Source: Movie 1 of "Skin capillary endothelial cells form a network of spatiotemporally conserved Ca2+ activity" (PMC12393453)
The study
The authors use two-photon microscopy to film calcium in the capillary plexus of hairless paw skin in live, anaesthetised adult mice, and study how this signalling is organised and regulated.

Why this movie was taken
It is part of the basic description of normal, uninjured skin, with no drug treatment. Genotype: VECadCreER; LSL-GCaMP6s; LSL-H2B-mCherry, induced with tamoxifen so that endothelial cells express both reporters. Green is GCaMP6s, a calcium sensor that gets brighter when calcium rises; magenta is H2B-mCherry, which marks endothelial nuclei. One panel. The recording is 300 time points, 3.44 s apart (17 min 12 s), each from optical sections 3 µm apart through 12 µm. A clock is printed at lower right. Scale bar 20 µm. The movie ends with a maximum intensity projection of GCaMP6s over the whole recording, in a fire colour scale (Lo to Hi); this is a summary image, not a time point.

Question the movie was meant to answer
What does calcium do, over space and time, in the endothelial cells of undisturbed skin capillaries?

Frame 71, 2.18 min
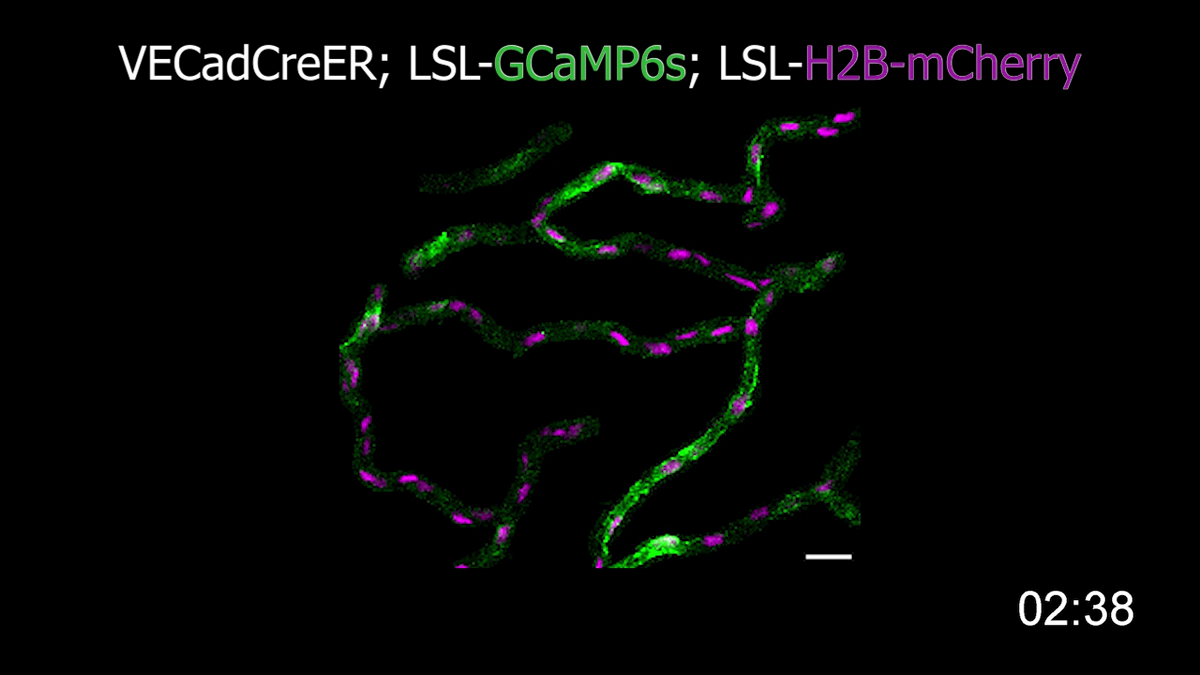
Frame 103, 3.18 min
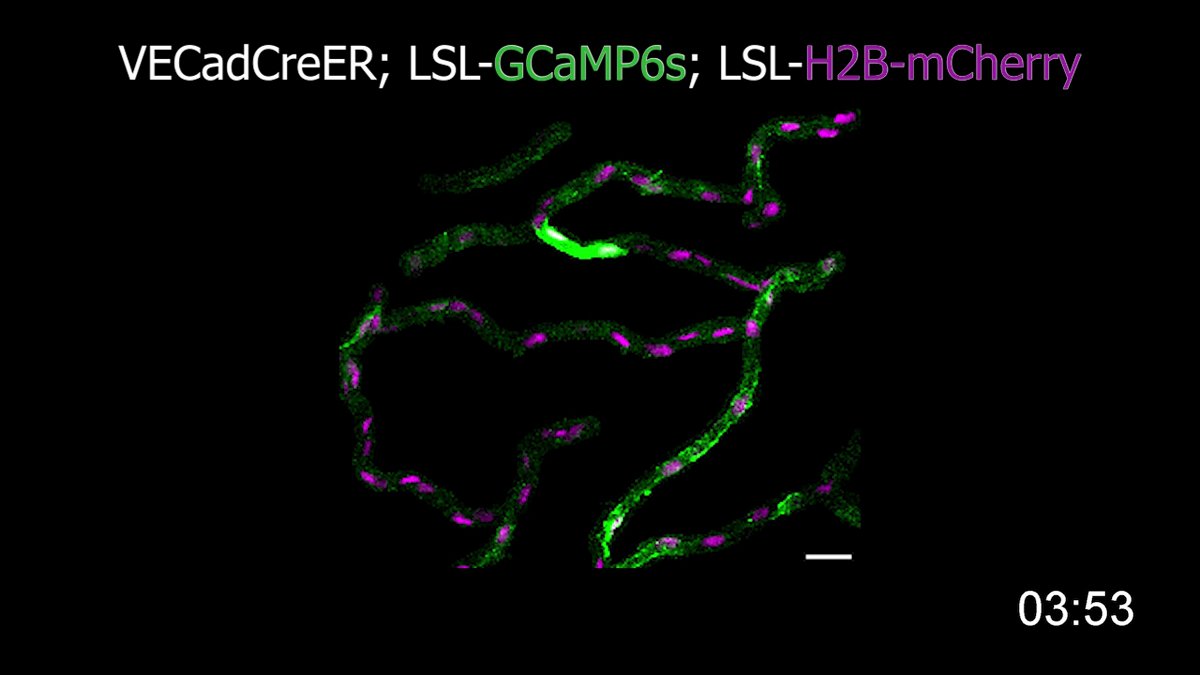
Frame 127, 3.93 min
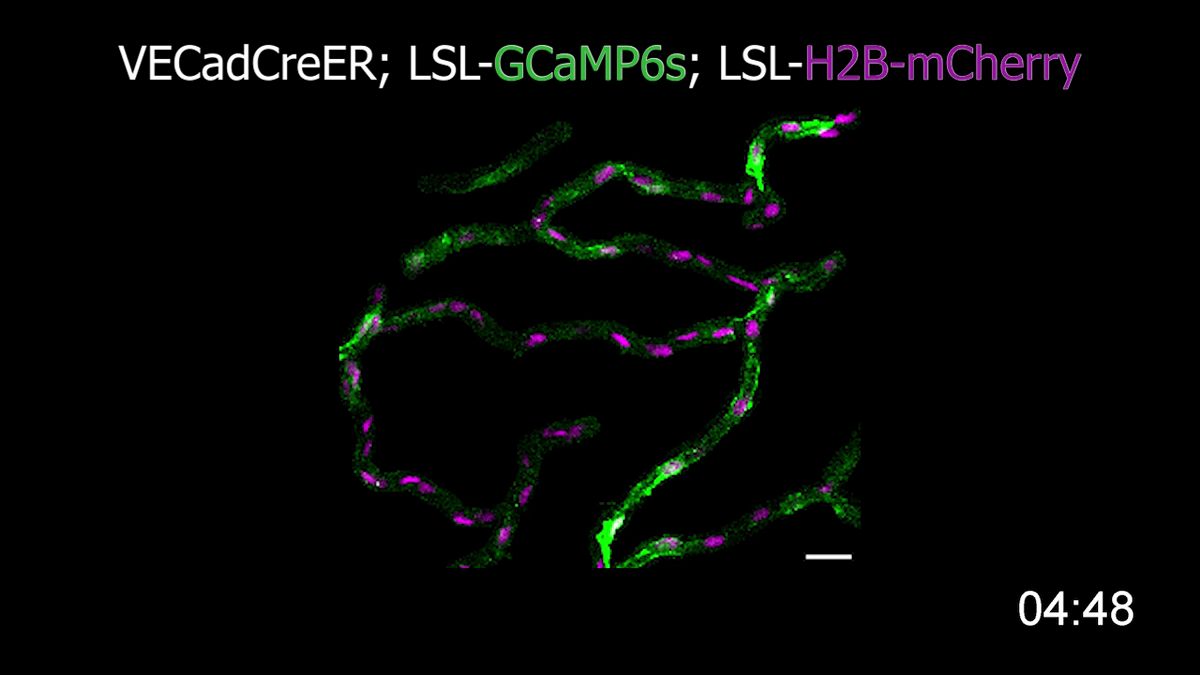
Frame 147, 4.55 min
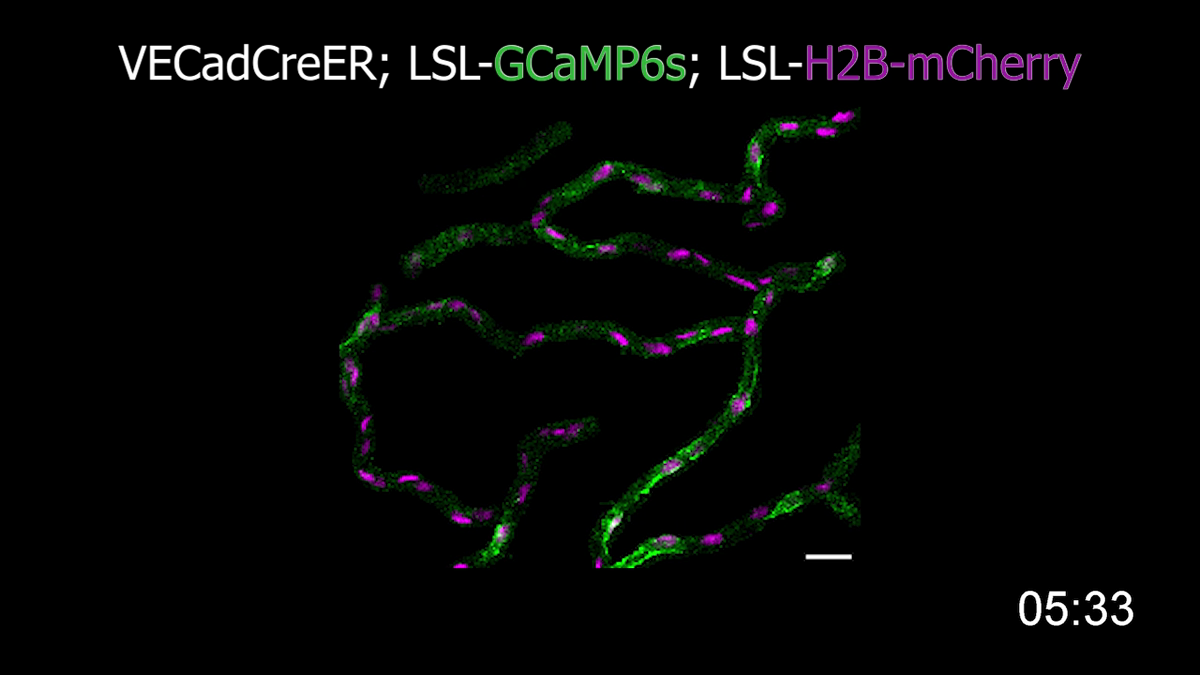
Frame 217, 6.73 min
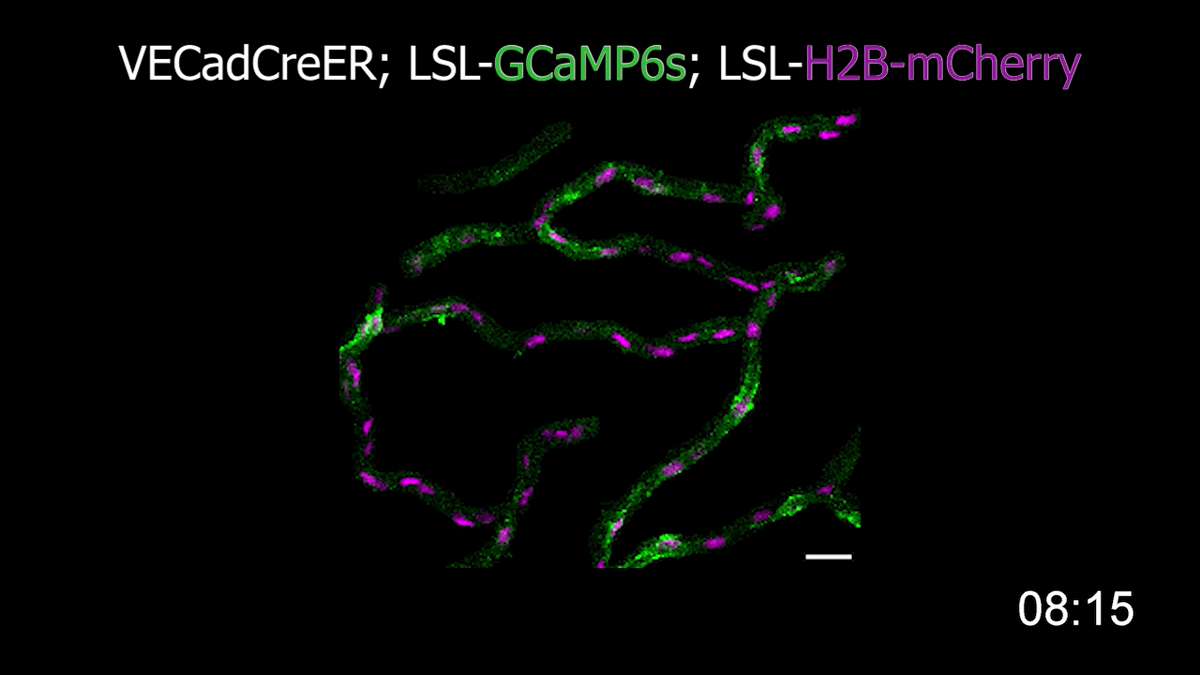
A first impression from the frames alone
Slow travelling signal, about 1 µm per second, moving toward the branch point more than once. Seen (notes): signal shifts about 15 µm in 15 s at 1:43-2:00, again toward the branch point at 6:42-7:06, and again from 7:44, partly along one wall. Established knowledge: regenerative calcium waves inside cells commonly travel at roughly ten to tens of µm per second, so this is slow. Inference: the repeated direction could reflect slow diffusion of a messenger, sequential activation of thin overlapping cells, or a local mechanical stimulus such as a slowly moving or squeezed leukocyte pressing on the wall.

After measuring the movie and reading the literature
Skin capillary calcium steps, not a steady wave
In one resting skin capillary, calcium flashes that looked like a slow wave creeping toward a junction are mostly neighbouring patches of wall lighting in steps, about as often away from the junction as toward it.

Three tests the claim needs are missing or came out against it. Coupling between patches is not established: one shift test favours it (4 border-spanning events against 1.2, p=0.02, uncorrected), but onset pairing (p=0.63, 0.29) and left-middle correlation (p=0.36) do not. No coincidence null was run for other tubes. Cell borders and blood cells are unlabelled, so neither 'cell' nor cause is shown.

What is seen is narrower. The tube entering the upper-left branch does show brightness shifting toward the branch at the three times named, partly along one wall, far beyond image motion of at most 0.8 µm. But of 14 events there, 5 run toward the branch, 4 away, and 5 are within one frame; none meets the rule for a slow ordered spread.

Kymographs over all 300 time points show patches rather than a sliding band. In the event at 6:42, left, middle and right switch on as three steps. In the event from 7:28, the left patch leads and then 19 µm lights within one frame. Distance divided by time across such steps gives roughly 1 µm per second without a front resolved at that speed.

The first event, 1:40-2:11, is mixed. It begins in the middle and goes both ways. About 60% of its rightward delay is one jump; then about 10 µm follows in order over 5.5 s. It also crosses the patch border, which counts against strictly sealed patches. Slow spread within one cell remains possible for this event.

The reader's refutation conditions are thus largely met, and the reader's suggestion of sequentially active overlapping cells fits best, as inference. A squeezed leukocyte is neither supported nor excluded.

Across the main movie and three control panels, 44 of 450 larger events are slow and ordered; 281 are within one frame. In 21 of the 44, half or more of the delay falls in a single 2 µm stretch, and only 4 come near a smooth ramp. Of 13 tubes with two or more slow events, 8 show both directions.

The paper reports neighbouring cells active in the same or the next frame (Figures 1D-E, S1B), with no speed or direction in what I opened. Figures S2-S5 and 2-5 were not opened. Slow capillary hand-offs are known in stimulated brain tissue. What is left as new is small: time order in one resting skin tube. The authors' 0.62 s recordings, with borders labelled, would settle it.

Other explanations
(a) One slow wave repeatedly moving toward the branch: about 5%. 5 toward against 4 away of 14 events; 0 of 14 met the slow-ordered rule.
(b) Slow messenger spread inside one long cell: about 15%. Fits event 1's part-gradual, both-way spread and the graded middle-right correlation; does not fit event 3, where 19 µm lit within 0.8 frame.
(c) Moving or squeezed leukocyte: about 3%. Event 1 spreads both ways from the middle, which argues against one moving object; no plasma or leukocyte label, so not excluded.
(d) Motion, focus or display artefact: about 2%. Shifts at most 2 px; neighbouring tubes do not brighten together by eye; focus untested.
Coincidence of independent pulses is a version of the best explanation, not a rival to it, and is not excluded.

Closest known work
Nearest: PMC12393453 (source, opened): neighbouring cells active together or one frame apart. Left as new: only the order in time within such groups, here in one tube.
PMC7935492 (opened, passages): slow, short-range intercellular Ca2+ signals in brain capillary endothelium, via Panx1 and ATP/P2X. Evoked, ex vivo; no speed in the passages returned.
PMC3531288 (opened, passages): stepwise endothelial chain in culture, about 1.8 s per cell, about 17 µm/s, mechanically evoked.
PMC12243451 (opened, passages): caged-IP3 waves in artery endothelium, about 70 µm/s.
PMC4720519 (opened, passages): zebrafish; separates intracellular from intercellular waves and calls intracellular ones rapid and uniform, unlike event 1 if that is one cell.
PMC10441279 (opened, passages): cites brain capillary proto-events and compound events. The original, PMC8294755, could not be opened.

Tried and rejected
Middle-to-right lag (peak +4 frames, asymmetry p=0.0145) vanished with event 1 removed (peak at lag 0): directional claim dropped. Path 10 in the main movie gave 3 slow events in one direction, but was picked after looking: not claimed. Having both signs across tubes was dropped as evidence because path orientation is arbitrary; within-tube reversals (8 of 13) replace it. The tube finder traced title text (paths 0 and 1): 4 false events removed, so 9/90 becomes 9/86. Missing tests, not runnable with no calls left: coincidence null for the 44 slow events, more shifts and multiple-test correction for the border test, scoring of Cx43cKO. Red signal falls from 8.73 to 6.35; only a running green baseline corrects slow change.

